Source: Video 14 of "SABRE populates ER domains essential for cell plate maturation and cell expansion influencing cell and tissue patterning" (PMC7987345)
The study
SABRE is a gene found throughout eukaryotes and first identified in plants. The authors deleted it in the moss Physcomitrium patens and used live imaging to ask where the protein sits and what it does in cell growth and cell division. Moss protonemata are filaments one cell thick. Plant cells divide by building a new cell plate between the daughters, using a microtubule array called the phragmoplast.

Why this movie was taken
It is part of the work on callose, a cell wall polysaccharide laid down at cell plates. Two protonemal cells are shown side by side, labelled in the frames: control (left) and sabre null, lacking SABRE (right). Green is GFP-tubulin, which labels microtubules; magenta is aniline blue, a callose-specific dye. Each image is a maximum projection of a deconvolved confocal Z-stack, taken every 10 min. The printed clock runs from 0 to 660 min; the control panel is blank in the last frame. Scale bar 10 µm.

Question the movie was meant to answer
Where and when do microtubules and callose staining appear during and after division, and do the two genotypes differ?

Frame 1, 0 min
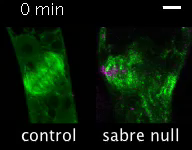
Moss protonemal cells divide by building a wall from the inside out. After chromosomes separate, the phragmoplast, two opposed sets of microtubules, guides vesicles to the midplane, where they fuse into a cell plate that grows outward to the parent wall. In other plants, callose is typically laid down in the plate as it flattens and matures, and is later largely replaced by stiffer polysaccharides. GFP-tubulin here reports the microtubules and aniline blue the callose, so the movie can test whether losing SABRE changes the timing or place of callose deposition relative to the phragmoplast.

The control cell is already dividing: a dense microtubule array spans it obliquely, brightest near the two side walls. This is most likely a phragmoplast that has expanded almost to the cortex, although a single projection cannot fully exclude an earlier stage. No callose is detectable within it, so any plate is still too young or too callose-poor to stain.

In the sabre null cell, microtubules form a ragged mass against one side wall and a separate patch along the opposite wall. Callose already stains at the first wall and reaches inward among those microtubules. That could mean early or misplaced deposition, but the two cells may simply not be at the same stage.

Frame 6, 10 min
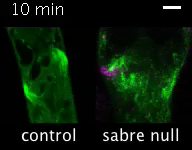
The control cell is finishing the outward phase of cytokinesis. In 10 min its microtubules have disappeared from the middle of the division plane and now persist as two bright clusters against opposite side walls, at the two ends of the earlier oblique array. This supports the late phragmoplast reading: microtubules depolymerise where the plate has formed and remain at its growing margin, which in projection appears as two edges. The tubulin released in the centre probably joins the diffuse cytoplasmic pool. Callose is still undetectable, so microtubule clearance from the centre precedes any visible staining here.

In the sabre null cell, the microtubule mass beside the callose has opened into two ragged groups on either side of it, while the opposite patch stays along its wall. With microtubules concentrated toward both side walls and sparse between them, this could be a disorderly late phragmoplast, comparable to the control's two edge clusters. The callose patch is essentially unchanged, reaching about 14 µm inward from the first wall. Callose therefore coexists with a substantial array, unlike in the control, though their unmatched stages still limit the comparison.

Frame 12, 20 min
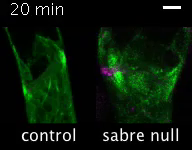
The control cell is dismantling the last of its phragmoplast. The clusters at both ends of the division plane have shrunk and dimmed into narrow strips on the side walls, as expected once the plate's margin reaches the parent wall and vesicle delivery winds down. Thin, mostly lengthwise microtubules now show in the lower daughter, probably as freed tubulin rebuilds an interphase array. Large unlabelled spaces, probably vacuole, occupy much of the upper daughter. Callose remains at most a trace beside one strip, too faint to count as deposition.

In the sabre null cell, microtubules beside the callose have condensed into two compact bundles flanking its inner end, one on each side of the plane, while those farther in have dispersed into diffuse speckle. This paired arrangement suggests phragmoplast halves persisting around a callose-containing plate segment. The callose itself has barely changed and does not span the cell, and the array along the opposite wall persists without detectable callose. Deposition is therefore confined to one side.

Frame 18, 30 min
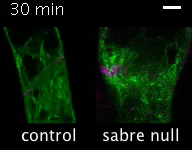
The control cell has begun depositing callose, now that its phragmoplast is gone. The two microtubule clusters have vanished, and in their place short, thin callose streaks lie along the oblique division plane, one at each junction with the side walls. The plate's middle remains unstained, so detectable callose starts at the attachment zone, where it may help seal or stabilise the fusion between new and parental walls. In Arabidopsis roots, by contrast, callose accumulates starting from the plate's centre (PMC8825336). The order here is microtubule clearance first, callose within about 10 min. The lower daughter has gained more lengthwise microtubules, consistent with a rebuilding interphase array.

The sabre null cell is also dismantling its dense arrays. The cluster along the opposite wall has largely dispersed, and the paired bundles have loosened into a broad speckled array around the callose, as late phragmoplast remnants would when they break down. The callose itself has hardly changed since 0 min: it is still a thick, granular patch at one wall, reaching no farther inward and without a counterpart opposite. Callose in the mutant thus accompanied the arrays before and during their loss, whereas the control deposits it in two thin, matched strips once its phragmoplast has gone.

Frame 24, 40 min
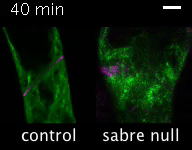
The control cell is building up callose along its new wall from the edges inward. Both strips at the side-wall junctions have brightened and lengthened, and faint staining now nearly links them along one thin, straight plane. Callose synthases are probably active in the plate membrane, most strongly or earliest near the attachment zone. However, the projection could also superimpose rim callose from above or below onto the middle. No phragmoplast has returned, so this deposition continues without one. The upper daughter has lost its cytoplasmic strands, leaving a large, probably vacuolar space beside the new wall.

The sabre null cell has not extended its callose: the patch remains thick and one-sided, with about the same footprint and inward reach as during the previous 30 min. Microtubules have thinned around the patch and regrouped into scattered clusters deeper in the cell and near the opposite wall. They form no recognisable phragmoplast, and no continuous callose-stained plate joins the two sides.

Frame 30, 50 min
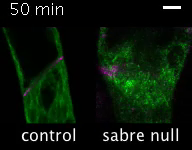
The control daughters are settling into interphase on either side of a wall that now separates two different cytoplasms. Lengthwise microtubules in the lower daughter have become denser and more ordered, curving around an unlabelled oval that could be the nucleus, which excludes tubulin, or a vacuole. In the upper daughter, tubulin is confined to a thin layer along the side walls, probably because a large vacuole presses the cytoplasm outward. Callose has gained little since 40 min: it still follows the plane, strongest at both wall junctions and faint between them, so the early rise has slowed.

In the sabre null cell, the callose patch stays thick and one-sided, now unextended for 20 min. The deeper microtubule clusters have dispersed into a broad speckled field below the patch, leaving one compact focus, so they were short-lived. Few long filaments are visible, unlike in the control's lower daughter. The field's upper edge lies near the level of the callose, but it could be a vacuole margin rather than an unstained plate.

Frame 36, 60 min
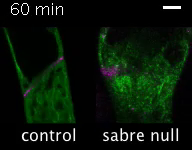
The control daughters are rearranging their cytoplasm while the new wall gains more callose. The large unlabelled oval in the lower daughter has given way to many small gaps, probably chloroplasts or small vacuoles that exclude tubulin. That makes a vacuole somewhat likelier than a nucleus for the oval, though a nucleus could have moved. The lengthwise microtubules are now less distinct, so the ordering I noted at 50 min was not sustained. Callose along the plane has risen by about a quarter since 50 min and is still strongest at both wall junctions, so deposition continues at a slower pace than at 30 to 40 min.

In the sabre null cell, the compact microtubule focus has spread into a broader speckled domain just below the callose patch, while a few longer filaments have appeared toward the opposite wall, perhaps the start of an interphase array. Callose remains thick and one-sided. Tubulin-rich cytoplasm now extends above the patch's level in the middle of the cell, favouring a shifting vacuole margin over an unstained plate for the earlier edge. This could mean the division plane is incomplete there, but cytoplasm overlapping in projection could look the same.

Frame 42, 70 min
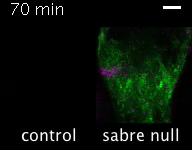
The sabre null cell is still reshuffling its microtubules around a callose deposit that has not become a recognisable cross-wall. The bright domain below the patch has broken into smaller clusters, and the longer filaments toward the opposite wall have given way to a short, bright bundle and denser speckle along that wall. This weakens my suggestion that an interphase array was starting. The rounded unlabelled space there has lost its outline, probably as a vacuole shifted.

Callose remains thick and one-sided, slightly flatter, with a faint trail reaching inward at the same level. That trail could mark a thin, callose-poor plate or low-level dye background, so incomplete division remains unproven.

The control panel is blank because its recording ended, so its last evidence is the straight wall at 60 min, still slowly gaining callose. Over that hour, the control deposited thin callose at both wall junctions after phragmoplast clearance, whereas the mutant kept one bulky patch beside disordered microtubules. With one cell each and unmatched stages, misplaced or excess deposition is better supported than early deposition.

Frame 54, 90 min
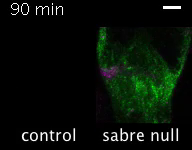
The sabre null cell now looks more like two compartments, though only one end of the boundary carries strong callose. Above the patch's level, an unlabelled space, probably vacuole, has enlarged beside the opposite wall and pressed the cytoplasm there into a thin layer. Below it, the cytoplasm stays rich in tubulin. A tubulin-poor band with faint dye signal runs inward from the patch between these regions, so my 60 min preference for a shifting vacuole margin now looks too strong. A thin, callose-poor plate would explain the difference, but overlapping cytoplasm in projection still could.

The short bundle near the opposite wall lengthened by 80 min, then gave way to broader oblique clusters by 90 min. These microtubules are probably turning over in a disorganised array, as they form no paired phragmoplast. The callose patch remains thick and one-sided without extending, so this microtubule remodelling has brought no matching deposit at the opposite wall.

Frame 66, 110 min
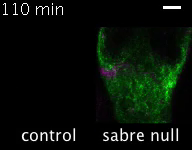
The sabre null cell is separating further into two unlike compartments, now resembling the control's vacuolated upper daughter and cytoplasm-rich lower one. By 100 min an unlabelled space, probably vacuole, has opened above the callose patch, and by 110 min such spaces flank a thinning central cytoplasm. The remaining upper cytoplasm hugs the side walls and curves over the patch's upper face, as it would against a solid barrier. This strengthens the case for a thin, callose-poor plate, although the middle of the boundary is still unresolved.

Callose remains bulky at one wall, but a thin, faint strand now extends inward from its upper edge, angled away from the lower compartment. It could be a misaligned plate segment. Meanwhile, the central microtubule clusters have dispersed into speckle, while a dense cluster has concentrated against the opposite wall, near the boundary level. This might mark an unfinished attachment site or simply cortical microtubules, since it has no paired phragmoplast form and no clear callose there.

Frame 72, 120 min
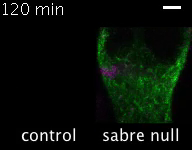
The sabre null cell is spreading its microtubules along the side walls, while its callose still marks only one end of the boundary. The dense cluster at the opposite wall has flattened within 10 min into a more even layer running up and down that wall, with a few oblique filaments splaying inward. It has left no clear callose there, so cortical microtubules rearranging during interphase now fit better than the unfinished attachment site I proposed at 110 min.

Callose remains a thick plug at the first wall, though it has dimmed by about a third since the first 10 min. The thin angled strand from its upper edge has blurred into a broader, faint lobe of similar strength, so a tilted or branched plate segment remains possible. Beside it, a broad, faintly stained, tubulin-poor band reaches toward the cell's middle, at the level of the band seen at 90 min. Its return at this level suggests something there excludes cytoplasm, perhaps a callose-poor plate, but it fades before the opposite wall, so complete separation remains unproven.

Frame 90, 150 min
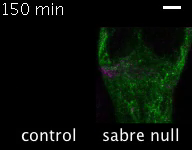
The sabre null cell is drawing its microtubules away from the opposite wall while faint dye signal spreads along the boundary without becoming a distinct cross-wall. The layer on that wall loosened by 130 to 140 min. By 150 min it persists mainly above the boundary, leaving scattered bright points below. This turnover again fits cortical remodelling, as no paired phragmoplast forms. Lengthwise streaks deep in the lower compartment could be an interphase array rebuilding.

The callose plug has lost roughly another quarter of its signal since 120 min and flattened into a wedge, so callose there is probably being removed or redistributed faster than it is made. From the wedge, faint, granular staining now runs inward in two directions, one angled into the upper compartment and strongest around 140 min, the other nearly level across the middle. A tilted or branched, callose-poor plate could produce both, but so could a curved plate seen in projection. A tiny dye speck near the opposite wall, below the plug's level, is too weak to count as a matching deposit, so callose remains strongly one-sided.

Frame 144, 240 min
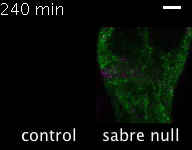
The sabre null cell is shifting its callose from a plug into a thin band along the boundary. Between 150 and 200 min, the wedge kept fading while the level trail sharpened into a thin, nearly straight band running from the first wall to about mid-cell. The band was strongest near 190 to 200 min and has dimmed by 240 min. Callose was therefore probably made along an existing membrane for a time, since no phragmoplast has reappeared, and turnover now outweighs it. The angled branch persists as a weak lobe on the upper side, fainter than at 140 to 150 min.

Tubulin-rich cytoplasm is interrupted at the band, yet along the opposite wall it runs past that level without a visible break. The speck there stood out near 160 min and a faint signal kept recurring at the same spot, at the end of a trail that bends down from the band. That leaves both a wall stub and a curved, callose-poor plate open. Unlabelled spaces, probably vacuoles, have also opened in the lower compartment, so its earlier contrast with the upper one is weaker evidence for separation than I suggested. A few lengthwise microtubules persist there, consistent with interphase.

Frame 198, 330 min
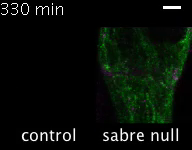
The sabre null cell now has clear callose at both ends of the boundary, hours after the first deposit and with no phragmoplast in sight. The first sign was a strengthening of the faint spot on the opposite wall at 270 to 320 min, where the trail from the band bends down to meet that wall. Then, between 320 and 330 min, a granular patch appeared about 6 µm higher along the same wall, toward the upper compartment, among tubulin-rich cytoplasm. It could mark late reinforcement of a plate's attachment, or a local wall deposit beside it. How long it will last is untested.

The lower compartment's cytoplasm now ends in a sharp edge that follows the band from the first wall, then bends down below the new patch. A narrow tubulin-poor seam is now distinct over the first half to two thirds of this path. Together these favour a thin, curved, uneven plate spanning most of the cell, though the seam is weak near the opposite wall and closure there is unproven. The first plug has become smaller and fainter, to about half its signal at 240 min, perhaps through callose turnover. Lengthwise microtubules in the lower compartment are clearer, consistent with interphase.

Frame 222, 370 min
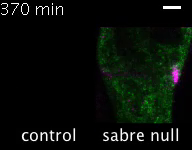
The sabre null cell is building a large callose deposit at the opposite wall, which settles the doubt about whether the granular patch there would last. Staining has strengthened at each step since 330 min, turning the patch into a dense plug about 10 µm long, now far brighter than the fading plug at the first wall. Callose synthases are probably active in a confined membrane area, supplied or switched on without a phragmoplast, since none has formed.

The plug lengthens along the side wall, mostly toward the upper compartment, rather than inward, so it looks more like local thickening of the parental wall than growth of a cross-wall. It could reinforce a faulty plate attachment or be a wound-like response to wall stress. Moss sphingolipid mutants that divide incompletely also form irregular, probably callose-containing deposits attached to cell walls (PMC12619088).

The thin band from the first wall remains faint and still fades before the plug. Near the plug, the lower compartment's sharp edge has blurred and tubulin-rich cytoplasm passes alongside, so this interval adds nothing to the case for closure there. The lengthwise microtubules there have given way to speckle.

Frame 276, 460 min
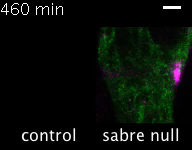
The sabre null cell has nearly stopped enlarging its callose plug at the opposite wall and is now maintaining it. Most of the further growth came by about 400 min. Since then the plug has held at roughly 12 to 14 µm, still elongated along the side wall with only a small extension into the upper compartment. The restricted footprint suggests that callose synthesis stays confined to one patch of membrane, although saturated staining could hide continued thickening. A self-limiting repair or wound-like response would fit, but so would reinforcement of a faulty attachment.

The callose band from the first wall flickers without extending and has thinned to granules by 460 min, so callose does not join the two deposits. The narrow tubulin-poor seam along it nevertheless keeps recurring at the same level past mid-cell, as a callose-poor plate would produce. Between the seam's clear part and the plug, tubulin-rich cytoplasm masks or interrupts it in most frames, leaving closure unproven.

Microtubules remain dynamic: short bundles below the band appeared near 400–410 min, ran lengthwise by 430 min, then dispersed. None formed a phragmoplast, so this looks like interphase turnover. Lengthwise tubulin-rich strands now separate probable vacuoles in the upper compartment.

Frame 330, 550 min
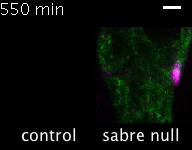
The sabre null cell is maintaining its callose plug while cytoplasm on the two sides of the boundary keeps rearranging. The plug remains about 12 to 14 µm long and against the opposite wall. Its signal peaked near 480 min and is slightly lower by 550 min, with less of the core saturated, so synthesis has probably slowed to match or fall below turnover. Small stained granules deep in the lower compartment have not dimmed consistently, which argues against dye bleaching as the main cause.

The tubulin-poor seam with faint dye signal persists from the first wall past mid-cell and, around 500 to 550 min, becomes traceable across most of the cell, bending toward the plug's lower end. The lower compartment's cytoplasm also rounds off just below the plug at 470 and 530 min. A thin, curved, callose-poor plate spanning most of the cell gains support. Cytoplasm again abuts the plug at 550 min, leaving closure unproven.

A few fine filaments reach toward the plug at 470 min but are gone by 490 min. With no paired array forming, this remains interphase turnover, and probable vacuoles continue reshaping the lower compartment.

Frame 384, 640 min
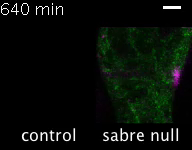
The sabre null cell is now shrinking its callose plug, while the boundary between its compartments becomes steadier. Since 550 min the plug has lost about a third of its signal and most of its saturated core, and has shortened from about 14 to 10 µm. The loss came from the end facing the upper compartment, while the lower end, close to where the boundary meets the wall, stayed in place. Callose removal therefore probably now exceeds synthesis, most clearly away from the boundary. The first plug also faded after its peak, and a transient repair-like deposit would behave this way. Bleaching is unlikely to explain it, because the band and the small stained granules in the lower compartment have not dimmed in parallel.

The tubulin-poor band recurs at the same level through most of the interval. By 590 min the lower cytoplasm has a sharp edge along it, and around 610 and 640 min that edge bends down toward the plug's lower end. This strengthens the case for a thin, callose-poor, curved plate, but tubulin-rich cytoplasm beside the plug still leaves closure unproven.

A branching microtubule focus deep in the lower compartment at 580 min is gone by 590 min, with no phragmoplast following. The upper compartment's large unlabelled space, probably vacuole, has given way to tubulin-rich cytoplasm.

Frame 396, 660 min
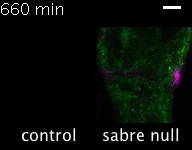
The sabre null cell ends the recording with callose at both ends of its boundary and still no demonstrated closure between them. The plug at the opposite wall keeps losing callose: over these 20 min its signal fell by a further 8% or so and its brightest part dimmed, with little further shortening from about 10 µm. The net removal I inferred at 640 min is therefore continuing, slowly.

From the first wall to about mid-cell, the faint callose band lies in a tubulin-poor gap. By 660 min, the upper compartment's cytoplasm forms a curved rim along it, as it would against a solid barrier. Toward the plug the gap is weaker and tubulin-rich cytoplasm runs past the band's level. Because the gap and the cytoplasmic edge have repeatedly bent down there toward the plug's lower end, a curved plate reaching close to that wall is likely, but the last part could still be open. A tubulin focus beside the plug at 660 min has no opposing partner, so it does not suggest a phragmoplast.

Overall, the control deposited thin callose at both junctions soon after phragmoplast clearance, whereas this mutant cell made bulky, uneven deposits hours apart. That fits faulty plate maturation or attachment, but this is one cell per genotype, with unmatched stages and no control after 60 min.

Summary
Moss cells divide when a phragmoplast guides vesicles into a cell plate that grows outward to the parent wall. In the control, the microtubule array spanned the cell at 0 min, cleared from the centre by 10 min and was gone by 30 min. Thin callose strips then appeared at both wall junctions, doubled by 40 min, were faintly linked across the plane by 40–50 min and were still rising at 60 min. The daughters' cytoplasms diverged, and the lower daughter formed lengthwise microtubules for a time.

The sabre null cell already had a bulky callose plug at one wall at 0 min, embedded in a ragged microtubule mass, with a second microtubule cluster on the opposite wall. These arrays, possibly a disorderly late phragmoplast, dispersed by about 30 min. The plug faded steadily from then on, while a thin band spread along the boundary, strongest at 190–200 min. A faint callose spot recurred where the boundary meets the opposite wall, and a large second plug appeared just above it from 330 min. It grew until about 400 min, peaked near 480 min, then lost about half its signal and shortened from 14 to 10 µm by 660 min. A narrow tubulin-poor seam, bending down toward the second plug's lower end, suggests a thin curved plate across most of the cell. Whether it closed stays unproven.

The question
Partly answered. In the control, clear callose followed phragmoplast disassembly (20–30 min) and marked a straight plane, strongest at its two ends (50 min). In the sabre null cell, callose overlapped with a disordered array from 0 min, stayed strongly one-sided for hours (50, 110 min), and formed a large plug at the opposite wall only later (330–370 min), with no phragmoplast present. The two cells therefore differ clearly in the amount, shape and symmetry of callose. This movie cannot time the onset in the mutant, which was not recorded. Another movie of the study, starting from membrane-stained plates in one cell of each genotype, argues against early deposition: callose rose there from about 7 min in the control but only from about 30 min in the sabre null cell. The plug at 0 min here is better read as abnormal local deposition than as early normal deposition. The movie shows one cell per genotype, the control ends after 60 min, and projection hides depth.

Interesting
First, the microtubule cluster on the opposite wall at 0 min lay where the seam later met that wall, and the late plug formed overlapping it but centred several micrometres toward the upper compartment. That site could be a poor plate attachment later sealed by callose, or a stress response. The position is measured; its meaning is a guess. Imaging from metaphase with membrane and callose synthase markers, and wounding controls, could separate these.

Second, the mutant's two plugs faded at different times, and the second shrank from one end, suggesting local callose turnover. Small stained granules in the same cell did not fade, which makes bleaching unlikely, though focus could still contribute. Restaining would test this.

Third, the seam near the second plug is weak, and cytoplasm often appears continuous there. The plate could be thin and callose-poor, or leave a gap. Confidence in a plate over the first half is fairly good, and in closure low. Single optical sections with a plasma membrane marker, or photoactivating a cytoplasmic protein on one side, would show whether the compartments are connected.

